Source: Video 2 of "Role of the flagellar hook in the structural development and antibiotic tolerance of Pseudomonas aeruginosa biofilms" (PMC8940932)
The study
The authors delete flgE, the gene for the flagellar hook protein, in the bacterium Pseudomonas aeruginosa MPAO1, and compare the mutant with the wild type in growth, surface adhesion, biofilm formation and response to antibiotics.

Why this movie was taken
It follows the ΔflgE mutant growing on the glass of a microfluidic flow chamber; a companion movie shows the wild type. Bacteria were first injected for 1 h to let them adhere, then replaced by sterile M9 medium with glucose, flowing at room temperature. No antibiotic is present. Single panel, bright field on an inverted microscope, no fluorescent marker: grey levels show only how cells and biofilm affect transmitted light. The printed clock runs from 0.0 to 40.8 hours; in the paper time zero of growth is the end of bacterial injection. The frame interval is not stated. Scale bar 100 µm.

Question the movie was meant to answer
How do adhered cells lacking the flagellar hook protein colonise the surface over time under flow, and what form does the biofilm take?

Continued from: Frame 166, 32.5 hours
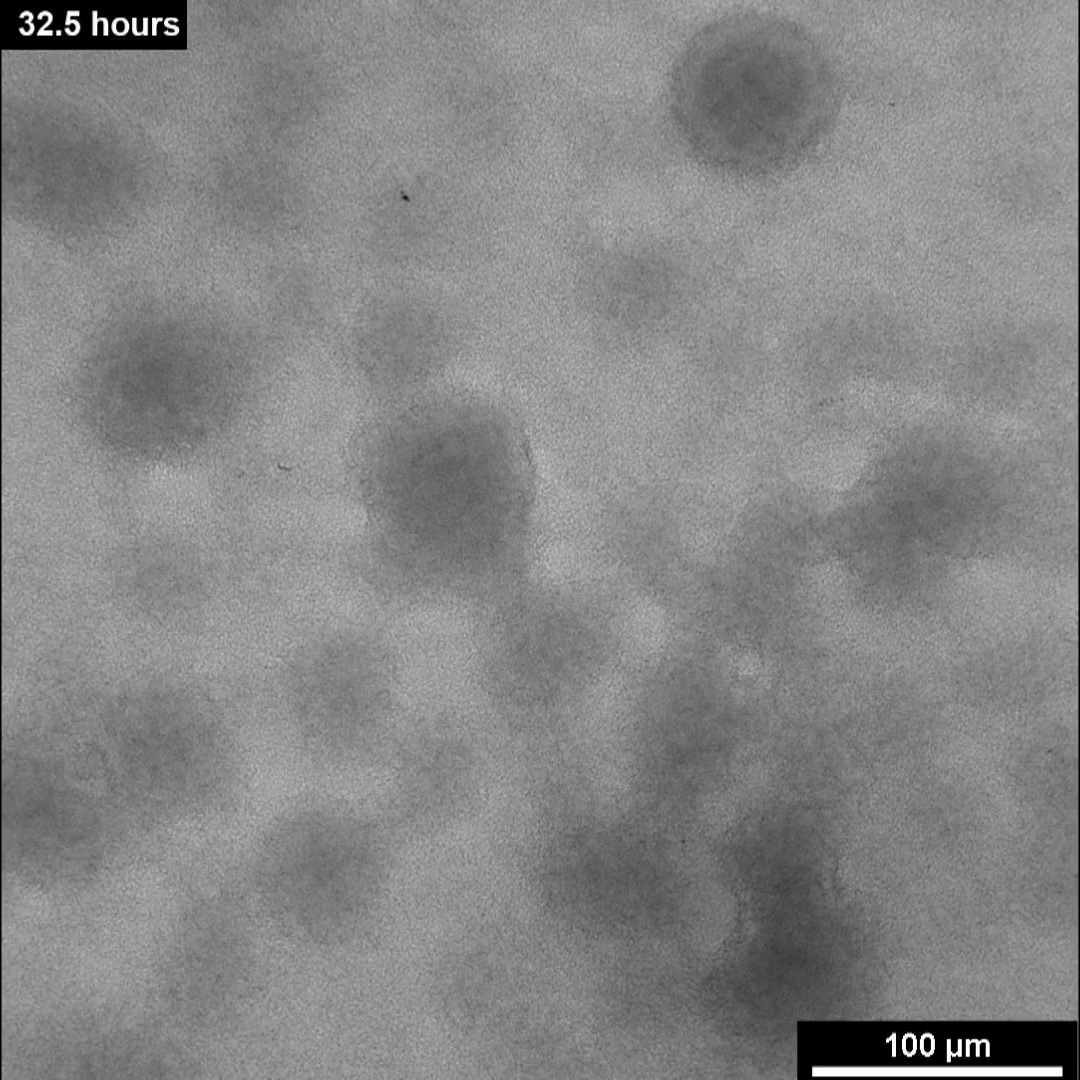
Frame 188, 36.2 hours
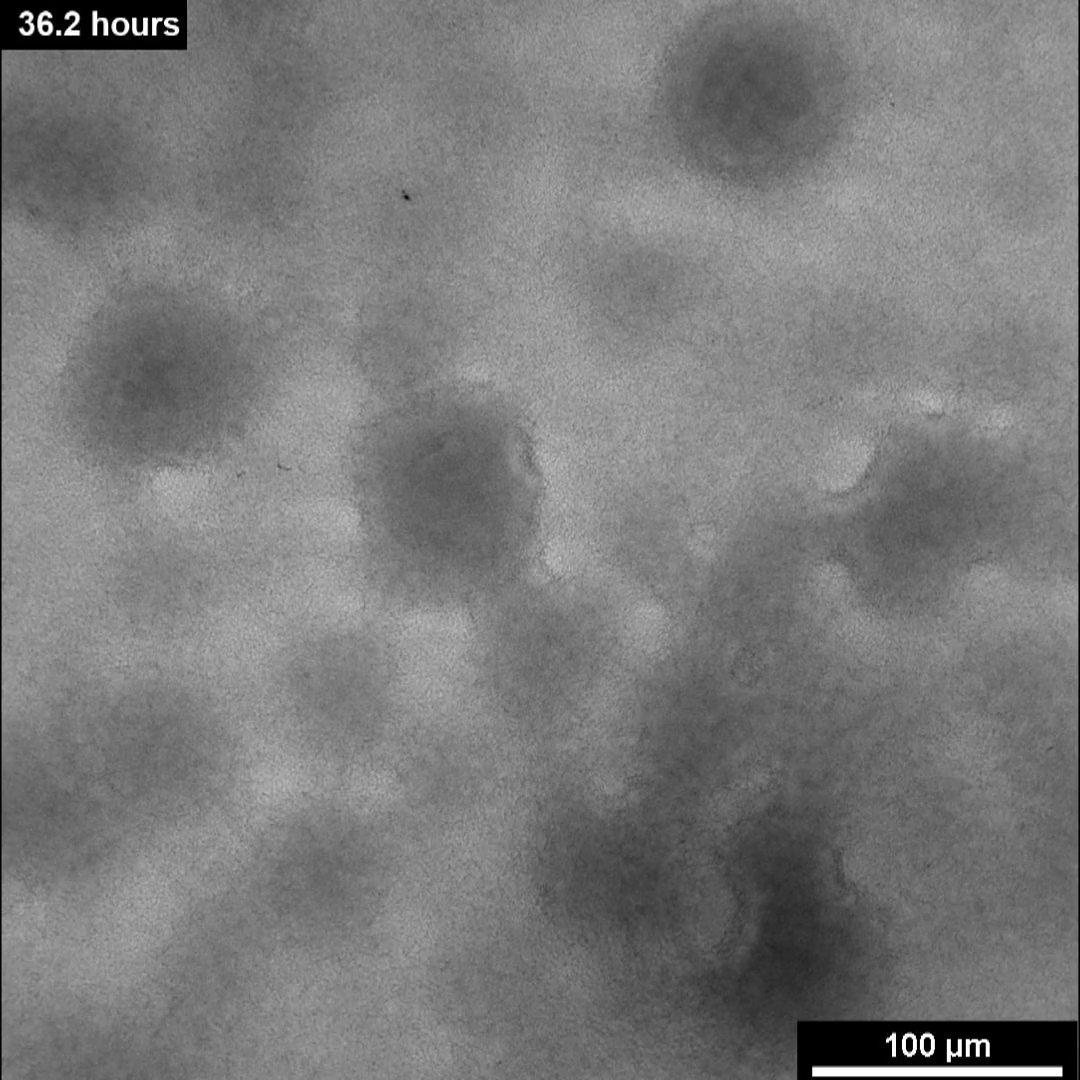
The ΔflgE biofilm is consolidating into large connected masses that still enclose thin, pale gaps. The fused pair keeps darkening, and the looser growth between it and the mounds above thickens into a nearly continuous bridge, probably as cells and matrix accumulate there. One small pale pocket within this bridge fades over about two hours, consistent with infilling, though biofilm above could also mask it.

Other gaps persist and gain smoother, sharper curved borders, notably beside the fused pair and the right-hand mound. Several barely darken while most of the biofilm around them does, so these sites have probably stopped thickening, and cohesive biofilm bulging over their edges could make such borders. Local flow, poor growth or steady cell departure could hold them thin, but the frames cannot show whether they are connected channels.

The isolated mound widens from about 67 to 75 µm, roughly 2 µm per hour, so the earlier steady advance may be slowing, although its edge is blurrier. Nutrient or oxygen limitation, or shedding, could explain this. Several small mounds fade further while staying in place, so overlying biofilm or cell loss remains possible.

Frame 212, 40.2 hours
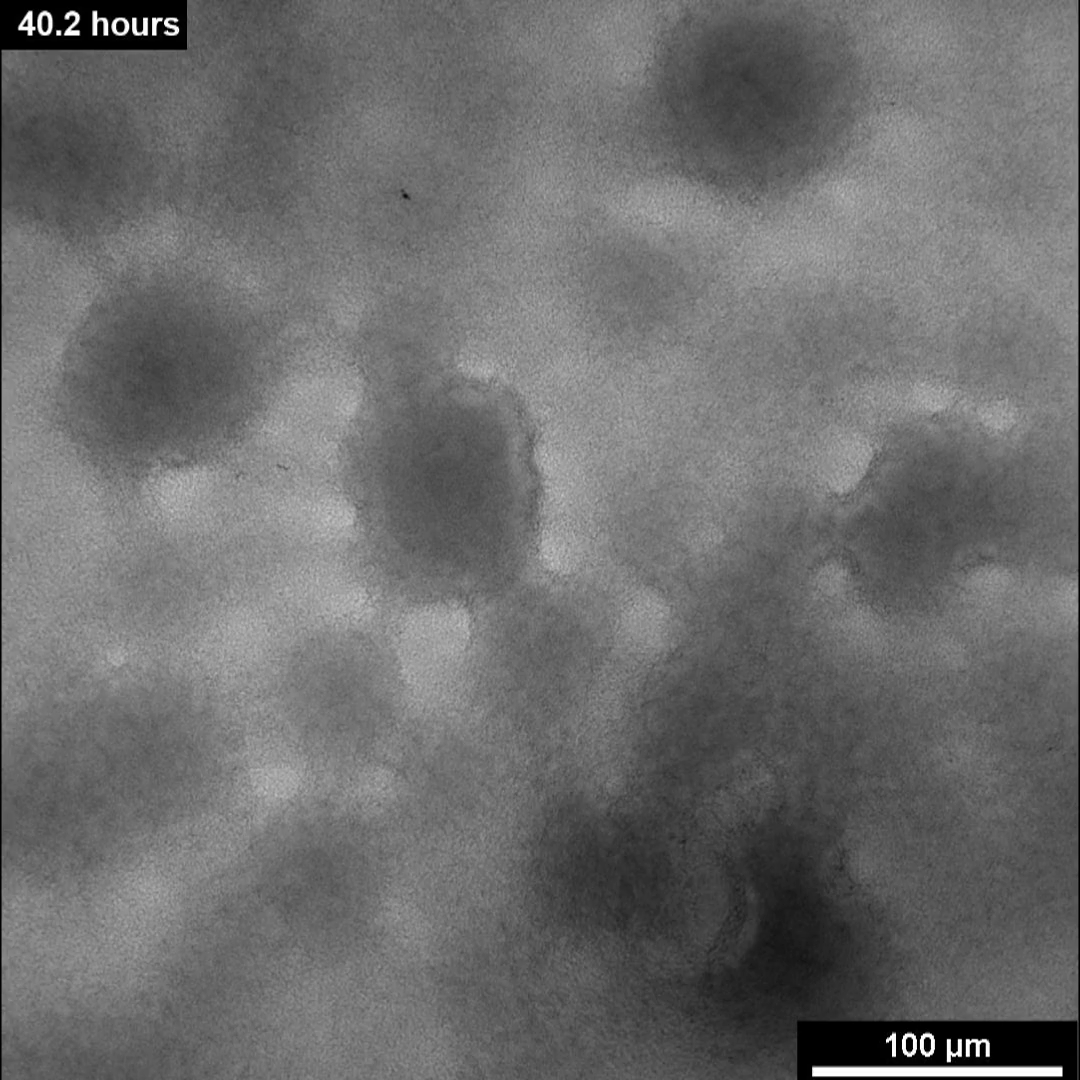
The ΔflgE biofilm is becoming a connected mass of thick mounds around lasting thin gaps. Surrounding biofilm darkens by about a tenth while the gap beneath the central mound loses only a few percent and the one below the left-hand mound stays unchanged, so thickening is a better explanation than dimmer illumination alone. Two neighbouring mounds near the left edge blend into one broad mass, while the small pocket in the bridge is now almost lost.

Other gaps hold their positions for four hours, and several gain crisper borders, especially beneath the central mound, whose flank also develops a sharper, layered rim. Cohesive, matrix-bound biofilm bulging around these sites would fit. The gap beneath the central mound still shows the carpet's fine speckle, so a thin layer of cells probably remains there. Local flow, cell departure or poor growth could keep the gaps thin, though refraction may exaggerate their edges.

The isolated mound widens from about 75 to 82 µm, just under 2 µm per hour. This supports the slowing suspected earlier, although its blurred edge limits precision. Nutrient or oxygen limitation and shedding both remain possible; no large detachment is visible.

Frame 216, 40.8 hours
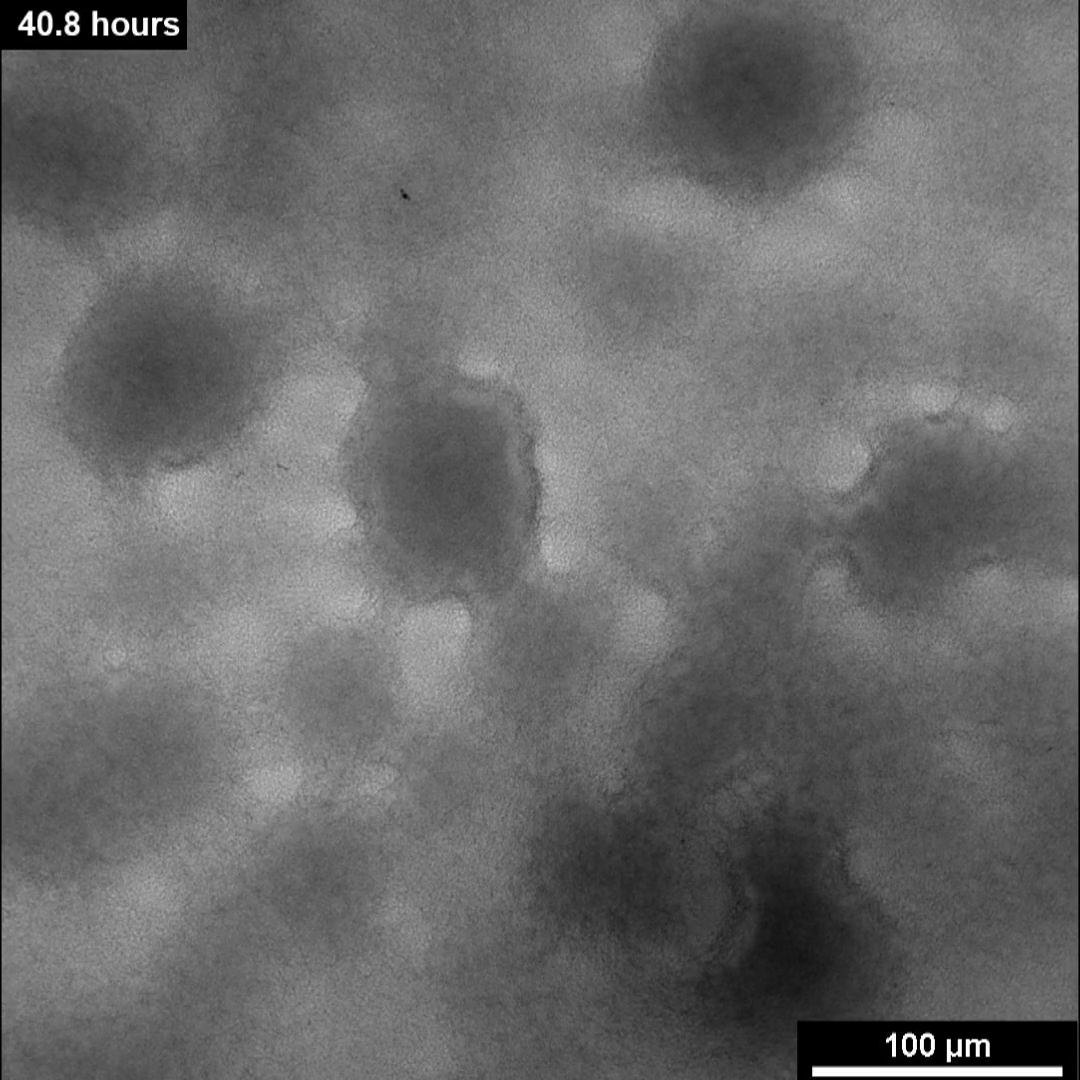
The ΔflgE biofilm holds its architecture over these last 36 minutes: thick mounds and their bridges keep their positions, and the larger thin gaps stay open. At just under 2 µm per hour, the isolated mound should widen by only about 1 µm, too little to measure at its blurred edge, so the suspected slowing is not tested further. No large detachment is visible.

The clearest change is local: the left-hand mound's border with its pale pocket becomes smoother and crisper, as does the central mound's border above its gap. Cohesive growth bulging over these edges would fit, though a small focus shift could contribute.

Overall, this mutant colonised the glass through scattered founders, clonal mounds and a filling surface layer, then formed an uneven, partly merged biofilm. Swimming was probably unnecessary for this. In the companion wild-type movie, cells instead close over the glass as a nearly flat, even layer and have built no comparable mounds when it ends at 36.3 hours. Loss of FlgE is therefore associated with the mounded form, although one field of each strain cannot prove the cause.

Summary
ΔflgE cells should be unable to swim, so this biofilm arises from attached founders, division and spread under flow. At 0.0 hours about a hundred rods lie scattered on nearly bare glass, and most hold their positions at 0.2 hours. By 5.6 hours cell area has risen nearly fourfold, a doubling about every two to three hours: half the rods lie in groups of four or more, the rest are single or in twos and threes. Lone rods then increase steadily between clones, while from 12 hours several clones develop dense cores. These spread and thicken together into rounded, probably multilayered mounds by 18.7 hours, and by 23.7 hours a nearly continuous carpet surrounds them. Anchored mounds then expand and merge from about 24 to 28 hours. The isolated mound widens from about 28 µm at 18.7 hours to 55 µm at 28.3 and about 82 µm at 40.2. Later growth thickens the mounds and bridges, leaving pale gaps at 40.8 hours that are probably thin biofilm. Matrix probably holds the masses together, but it is not visible here.

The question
The movie largely answers the question. It shows clearly that ΔflgE cells colonise the glass in two ways: clones build mounds where founders attached (5.6–18.7 hours), and single cells fill the surface between them (5.6–23.7 hours). The final form is uneven: thick, partly merged mounds with pale gaps (28.3–40.8 hours). Adhesion and biofilm formation therefore do not require a complete flagellum. The companion wild-type movie instead shows a nearly flat, even layer; at about 36 hours its mound-scale unevenness is roughly a quarter of the mutant's. The mounded form thus goes with FlgE loss, but one field per strain cannot prove cause; replicates and complementation would be needed. The movie does not trace whether individual settlers crawled, divided in place or came from upstream, nor does it measure height or matrix.

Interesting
Mounds form in the mutant but not in the wild type. Other flagellar mutants of P. aeruginosa overproduce the adhesive exopolysaccharides Pel and Psl on surfaces (PMC7314104, PMC12288467), which could hold daughters together. Confidence is high for the difference between these two movies, low for the cause. Matrix staining and a ΔflgE strain lacking Pel and Psl would test it.

Mound diameter grows almost linearly, at roughly 2.5–3 µm per hour from 19 to 32.5 hours, then about 2. Growth may be confined to an oxygen- or glucose-fed outer shell, though shedding could also limit it. Confidence is moderate for the trend, low for the cause. Oxygen microsensors, a growth reporter and confocal height measurements would test this.

Clone edges gain and lose strands within minutes (14.0, 16.0 and 19.0 hours), too fast for growth. The companion twitching movie shows ΔflgE rods moving several micrometres in ten minutes in mixed directions, so type IV pili are a good candidate, though flow may also act. Confidence is high for remodelling, moderate for pili. Faster imaging of a ΔflgE ΔpilA double mutant at several flow rates would test this.

Pale gaps beside mounds keep nearly constant brightness from about 28 to 40.8 hours while the surroundings darken, and the one examined closely keeps the carpet's speckle. They are probably places where the layer stopped thickening, perhaps because of local flow or poor growth. Confidence is moderate that they are thin, low that they are channels. Fluorescent beads or dye with confocal imaging would tell.

